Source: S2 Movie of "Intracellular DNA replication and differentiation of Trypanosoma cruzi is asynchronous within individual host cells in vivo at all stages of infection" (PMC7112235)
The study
The authors use T. cruzi parasites carrying a bioluminescent/fluorescent fusion protein to find infected cells in mice and in culture, and examine parasite replication, differentiation and shape within individual host cells.

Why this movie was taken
It is the second of two live recordings of infected cultured cells, made to complement assays on fixed cells and tissue. The host cells are MA104 (fetal African green monkey kidney epithelial) cells, 6 days after infection. Green is the parasites (mNeonGreen; the strain is presumably CL-Luc::Neon, though the caption says only T. cruzi). Blue is nuclei; the dye used for the live imaging is not named. Single panel, inverted Nikon microscope, 20x objective, 37°C and 5% CO2, sequences processed with a deconvolution app. No drug treatment is mentioned. Scale bar 20 µm. 22 frames; the frame interval and total duration are not stated, and no clock is visible in the frames supplied.

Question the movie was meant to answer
What do the living parasites within a single infected host cell look like, how do they behave over the recording, and how do they compare with one another?

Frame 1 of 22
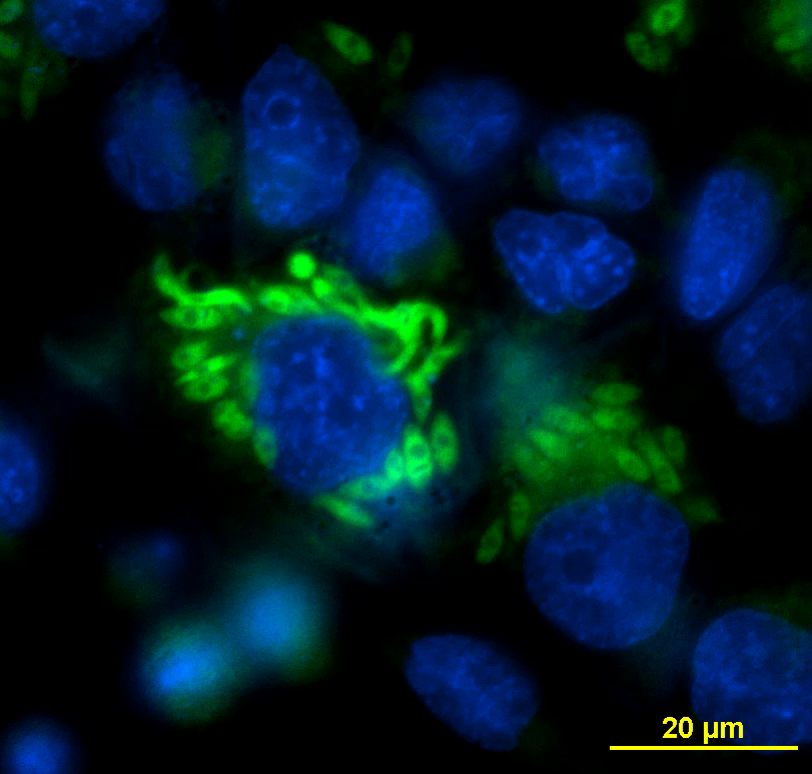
Trypanosoma cruzi lives free in the host cytosol after escaping its entry vacuole. There, amastigotes, rounded with only a short flagellum, divide by binary fission. They later elongate into motile, flagellated trypomastigotes, which leave when the host cell ruptures and infect other cells. If the parasites sharing one cytoplasm kept in step, they should all look alike at a given moment, and this recording can test that in living cells.

At six days, the central MA104 cell already holds a mixed population, crowded around a large, intact nucleus. Along its flanks lie plump, ovoid parasites about 5–6.5 µm long, amastigote-like, though some taper at both ends like the leaf-shaped intermediates described elsewhere (PMC11510640). mNeonGreen fills the body but leaves a round dark area, probably the nucleus, and in some a dark bar beside it, probably the disc-shaped kinetoplast of replicative forms seen edge-on (PMC2700280). Along one side, slender, curved bodies, some looping back on themselves, look like parasites partway to or already trypomastigotes, though overlapping cells could mimic length. A compact bright sphere may be a rounded or degenerating parasite, or one seen end-on.

The neighbouring cell carries dimmer and more uniform oval to spindle-shaped parasites, while several nearby nuclei have no obvious parasites in focus. Infection therefore differs between cells as well as within one. A single frame cannot show whether the slender forms move, or whether any parasite is dividing.

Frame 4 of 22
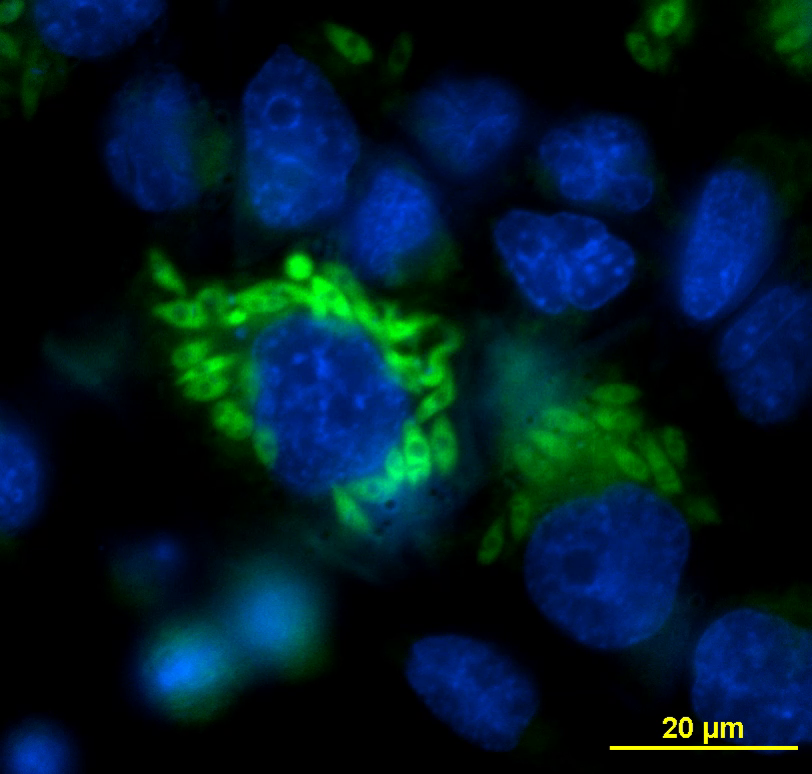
The slender parasites in the central cell are alive and actively bending, while the ovoid ones beside them stay put. Along the upper side of the host nucleus, looped bodies curl into a ring, open into an S-shape and rearrange between frames, which favours truly long, flexible cells over overlapping short ones. The likely motor is dynein in a flagellum attached along the body, so each beat bends the whole cell, as in trypomastigotes; the flagellum itself is not resolved.

The amastigote-like parasites on the flanks keep their places and outlines, as do those in the neighbouring cell, so flow or drift of the host cytoplasm cannot explain the motion. A short spindle-shaped parasite beneath the nucleus swings back and forth, perhaps an intermediate with a growing flagellum. Motile and non-motile forms thus share one cytoplasm, arguing against synchronous differentiation. The host nucleus stays intact, and no division or escape is visible. The bright sphere barely shifts, so its identity remains open.

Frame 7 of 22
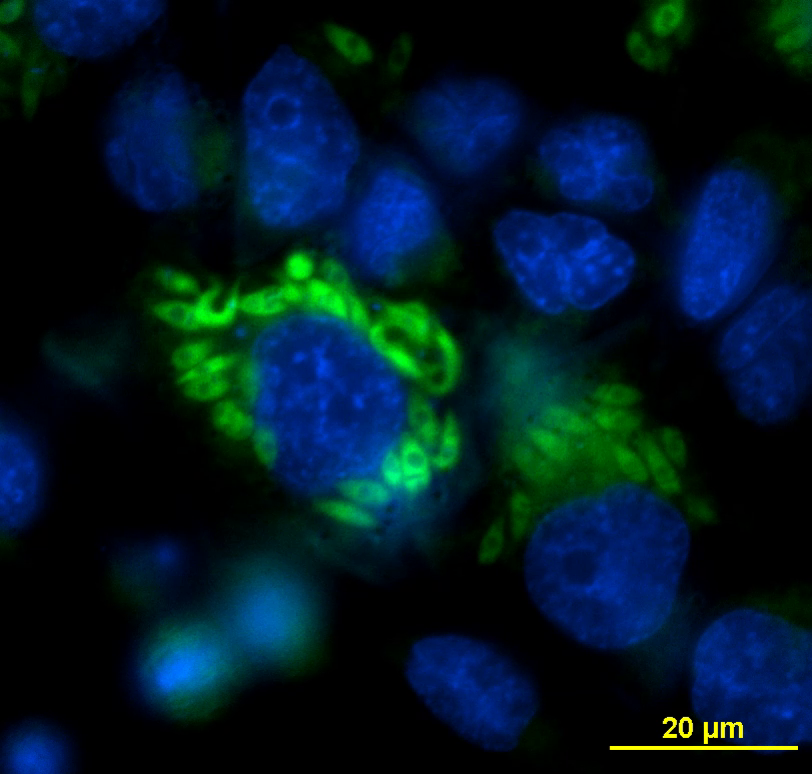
The motile parasites keep bending vigorously but remain within the host cell, as expected if their flagella are beating in a crowded cytoplasm. On the flank facing the neighbouring infected cell, tangled slender bodies rearrange at each frame and now form an arch nearly 10 µm long around a gap only about 3 µm wide. Several DNA spots lie in or beside the tangle, so more than one parasite probably builds the arch and its span is not one cell's length.

At the opposite end of the cluster, another parasite folds into a hook with a compact DNA spot near one end, probably its kinetoplast. In other work this lies behind the nucleus in trypomastigotes and in front of it in amastigotes (PMC11510640), but no nucleus is resolved here to compare. The tapered parasite at the outer tip swings from upright to nearly flat. The spindle-shaped parasite beneath the nucleus swings back from steep to shallow in two steps, by weak propulsion of its own or a push from neighbours.

The flank facing the infected neighbour is becoming more active further down: beside the brightest ovoid pair, which stays put, a plump parasite shifts inward and a slender, curved one appears outside it. The opposite flank's ovoid group and the neighbouring cell's parasites hold position, so motility differs both within and between hosts. The host nucleus remains intact, with no visible escape or completed division.

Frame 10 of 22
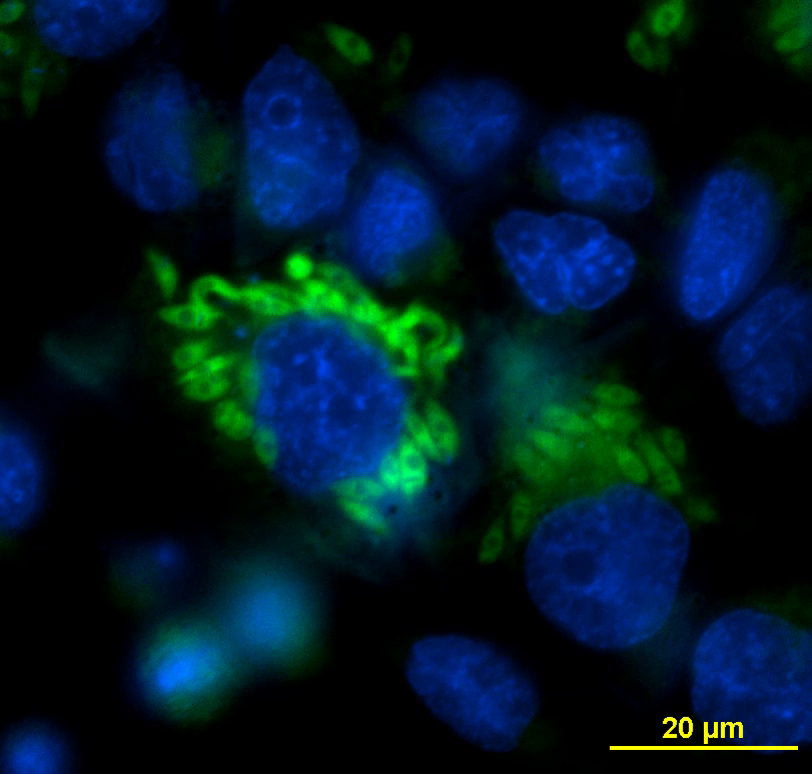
The long parasites keep bending without making net progress, probably because their beating flagella work against a crowded cytoplasm and the host cell's edge. On the side facing the infected neighbour, the arch opens within one frame into several tapered ends pointing different ways, then tightens into a smaller loop. The arch was therefore at least partly a chance alignment of several parasites.

Better evidence of length lies at the opposite end, where the hooked parasite uncoils into a wave and then arches again, its thin, flexible part seeming to join a wider body. It may be an intermediate, though overlap remains possible. The tip parasite swings upright again, so its movement is reversible.

The spindle-shaped parasite beneath the nucleus tilts early, then holds its angle. Next to the brightest ovoid pair, which stays put, two different parasites lie side by side: a plump one with a clear round nucleus that turns only slowly, and a slender one that flicks outward and then tucks in against it. A parasite that barely travels and one that swings quickly thus sit in contact, which fits different degrees of flagellar growth, although the slender one could also be pushed. The far flank's ovoid parasites and the neighbouring cell's remain still, sustaining the contrast in motility.

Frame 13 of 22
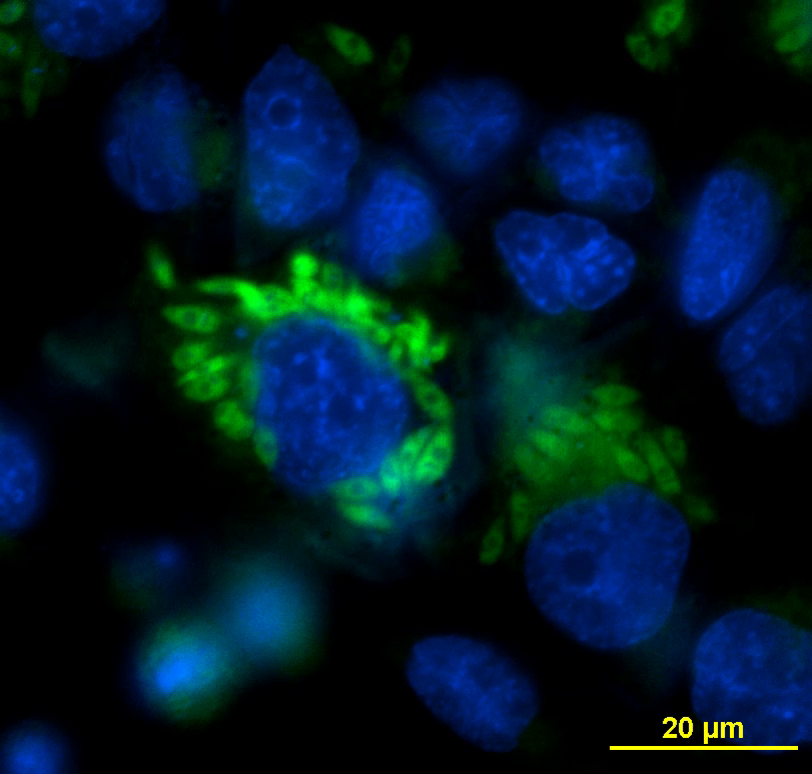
The beating parasites keep changing the shape of the population, and one of them now shows its own form clearly. At the outer end of the cluster, a parasite arches, then straightens into a spear at least 8 µm long, with a wide body tapering to a thin outer tip. That continuous taper favours one elongated, flexible cell over overlapping ones, probably a late intermediate or trypomastigote. Its wide part now lies against the parasites beside the host nucleus, whereas the hook seen here earlier had its wide part outward, so either the cell has turned round or a second parasite has taken its place.

On the side facing the infected neighbour, the tangle opens, refolds into a tight loop and packs into short ends, so length cannot be judged there. Beneath it, the slender parasite swings outward again, then slides in against the brightest ovoid pair. The pair now moves for the first time: the larger cell tilts and shifts outward, leaving the slender parasite lying between the two. The timing suggests that the motile cell wedges them apart, so an ovoid parasite can be moved without swimming.

The bright sphere now seems joined to a neck, perhaps a folded parasite, perhaps overlap. The far-flank amastigotes and the neighbouring cell's parasites remain still.

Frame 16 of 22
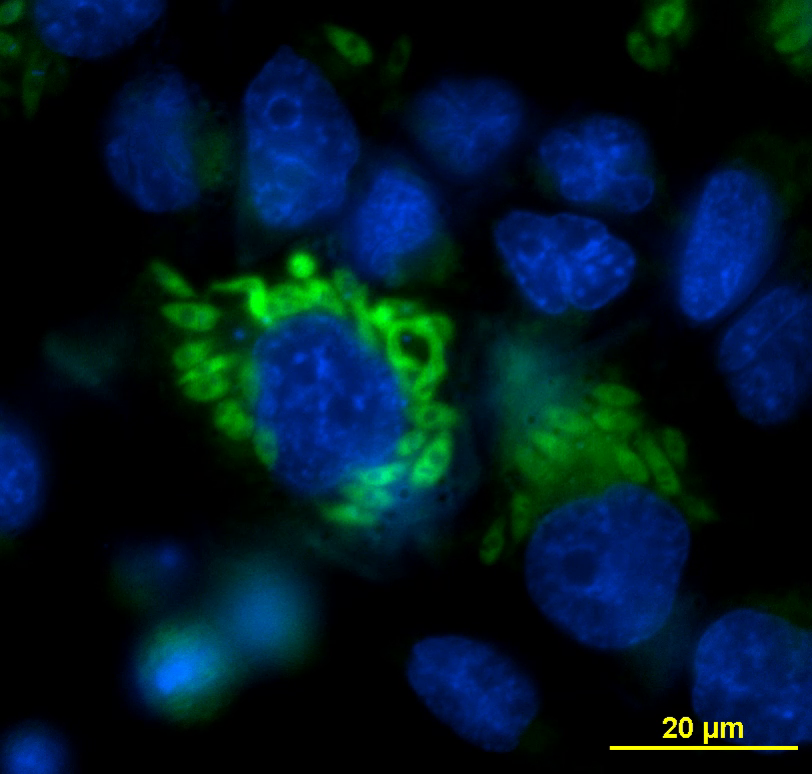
The long parasites keep beating in place, and the spear-shaped one gives the first hints of which way round it lies. It folds, arches and now bends almost at right angles. Its thin end sweeps most while the wide body stays near the host nucleus, and a faint thread about 2 µm long briefly trails beyond the thin end. A DNA spot, probably a kinetoplast, lies beside the wide end at the start and end of this interval. If it belongs to this cell and the cell is already a trypomastigote, whose kinetoplast lies toward the posterior, the sweeping thin end is anterior and carries the free flagellum; the spot could also belong to a neighbour, and the thread could be motion blur.

Facing the infected neighbour, the packed ends spread into a comb of slender bodies, fold into an angular loop, then close into a smooth ring about 6 µm across. One parasite curled that way would be roughly 15 µm long, but several parasites were crowded there two frames ago, so two or more lying end to end are at least as likely.

Below the tangle, the ovoid group loosens and a smaller body pivots from upright to nearly flat. This looks like jostling or weak self-movement; no cleavage furrow is seen, so it is not evidence of division. The sphere's "neck" has gone, so overlap is likelier than a folded parasite. Far-flank amastigotes and the neighbouring cell's parasites remain still.

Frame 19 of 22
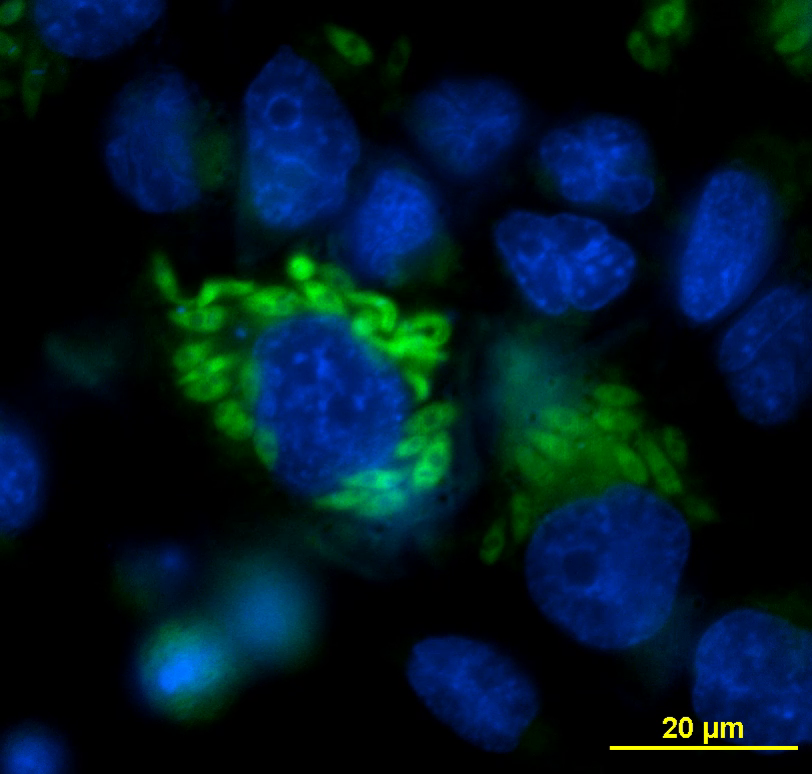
The beating parasites keep reshaping, and several clearly share the space facing the infected neighbour. There, the ring fans into parallel curved bodies, narrows to a loop, then separates into a hooked body, a smaller outer loop and a detached curved end, so the ring was probably not one cell, though the hook still looks like one flexible parasite.

The spear-shaped parasite folds into a compact mass, then throws its thin end outward. A small DNA-dye spot lies just beyond the outer side in all three frames and moves further out each time. It is probably a kinetoplast recorded slightly out of step with a fast-moving body. A similar spot had lain beside the wide, inner end just before. Either the cell reversed within the compact fold, so that its posterior now points outward, or the two spots belong to different parasites; which end leads is therefore undecided.

The outer-tip parasite swings more upright again, while spindle-shaped bodies beneath the nucleus spread and realign. Far-flank amastigotes and the neighbouring cell's parasites hold still, and the host nucleus remains intact.

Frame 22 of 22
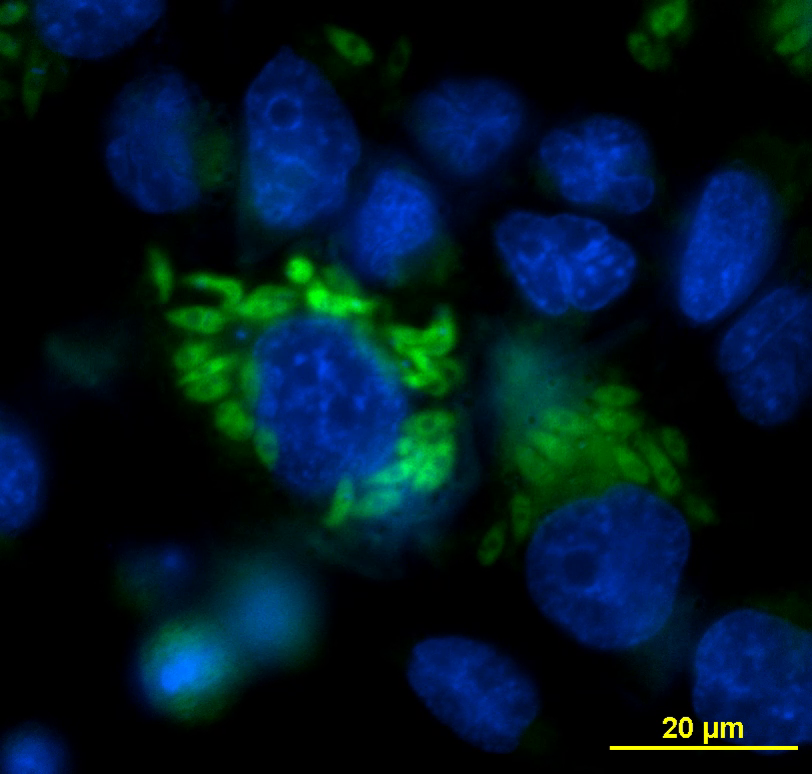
The population ends the recording still mixed, with vigorously bending parasites beside still ones in one intact host cell. At the outer end of the cluster, the long parasite arches, contracts to a short crescent and re-extends as a hook. A DNA spot sits at the crown of the arch, then near one end of the crescent, then close to the hook's outer tip. A spot that rides with the body makes a kinetoplast of its own likelier and would make the sweeping end posterior if this is a trypomastigote. That remains tentative, because a spot lay at the opposite, wide end a few frames earlier, the body is not followed without breaks, and neither nucleus nor flagellum is resolved.

Facing the infected neighbour, the tangle splays, opens into two angular loops and packs again, with DNA spots near more than one tip, supporting several parasites.

Beneath the nucleus, a spindle-shaped parasite swings from nearly flat to upright within one frame, then holds. So fast a turn suggests a flagellum of its own, though a neighbour's push remains possible.

A still, ovoid parasite with a clear nucleus lies right beside the beating hook, and the far-flank amastigotes and the neighbour's parasites also stay put. Coexisting forms fit asynchronous differentiation, but no parasite visibly completes a transformation, divides or escapes.

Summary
*T. cruzi* multiplies as amastigotes in the host cytosol, then elongates into flagellated trypomastigotes that, in other work, leave when the host cell ruptures. This movie catches one MA104 cell holding several forms; only frame numbers are available, since no interval is given. In frame 1, ovoid amastigote-like parasites lie beside slender, curved ones around an intact nucleus. By frame 4 the slender parasites are bending, probably driven by attached flagella. They stay within the cluster to frame 22, arching (7), packing (13), curling into a ring (16) and splaying (22). One parasite stretches into a spear at least 8 µm long in frame 13, and a hook occupies the same place in frame 22. Next to the brightest ovoid pair, a slender parasite flicks in and out, then pushes in against the pair, which shifts only then (12–13). Spindle-shaped parasites beneath the nucleus pivot, by self-movement or pushing. The far-flank amastigotes and the neighbouring cell's parasites hold their places throughout. No parasite visibly completes division, transformation or escape, so the movie samples coexisting states rather than following differentiation.

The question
Living parasites within this one host cell differ in both shape and behaviour: long, flexible, beating forms share the cytoplasm with still, ovoid amastigote-like forms, some leaf-shaped, and a few pivoting spindle-shaped ones. Leaf-shaped and epimastigote-like intermediates are described in fixed cells (PMC11510640). Frames 1, 7, 13, 16 and 22 show the contrast: the tangle facing the infected neighbour and the outer end of the cluster keep changing while the far flank does not. The movie answers this clearly for motility and partly for developmental stage, because overlap and orientation distort apparent length, and flagella are unresolved. A body that holds still may still have a beating flagellum, since amastigotes' short flagella beat in other work (PMC10128032). The mixture supports asynchronous differentiation, already noted in other work (PMC2700280), but one cell cannot show how common it is, and multiple invasions at different times could also produce it.

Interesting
The still amastigotes occupy one compact flank, while moving parasites extend around most of the remaining nuclear edge, most vigorously toward the infected neighbour and at the outer end. The division is not strict: one ovoid parasite lies still right beside the beating hook (frame 22). Local clones or local host conditions might set differentiation timing, or motile cells may simply gather where there is space. Confidence is high for the pattern here, low for the cause. Mixed-colour infections and long-term lineage tracking would test it.

The nuclei of the two prominently infected cells look larger than most nearby nuclei, each roughly 200 µm² or more against about 75–150 µm². Infected human fibroblasts can copy their DNA and nuclei but fail at cytokinesis, which makes them multinucleate (PMC2709661); here each cell shows one large nucleus, so raised ploidy is only a guess, and large cells might instead tolerate more parasites. Confidence is low with two cells; measuring nuclear area and DNA content against parasite load, starting before infection, would separate these.

DNA spots, probably kinetoplasts, hint at which end of the outer long parasite is which, but they disagree: one lies by the wide inner end in frame 16, beyond the outer end in frames 17–19, and near the hook's outer tip in frame 22. The parasite may have turned round inside its compact fold, or two parasites may be trading places. Confidence is low; faster, simultaneous imaging with flagellar and kinetoplast markers would test it.

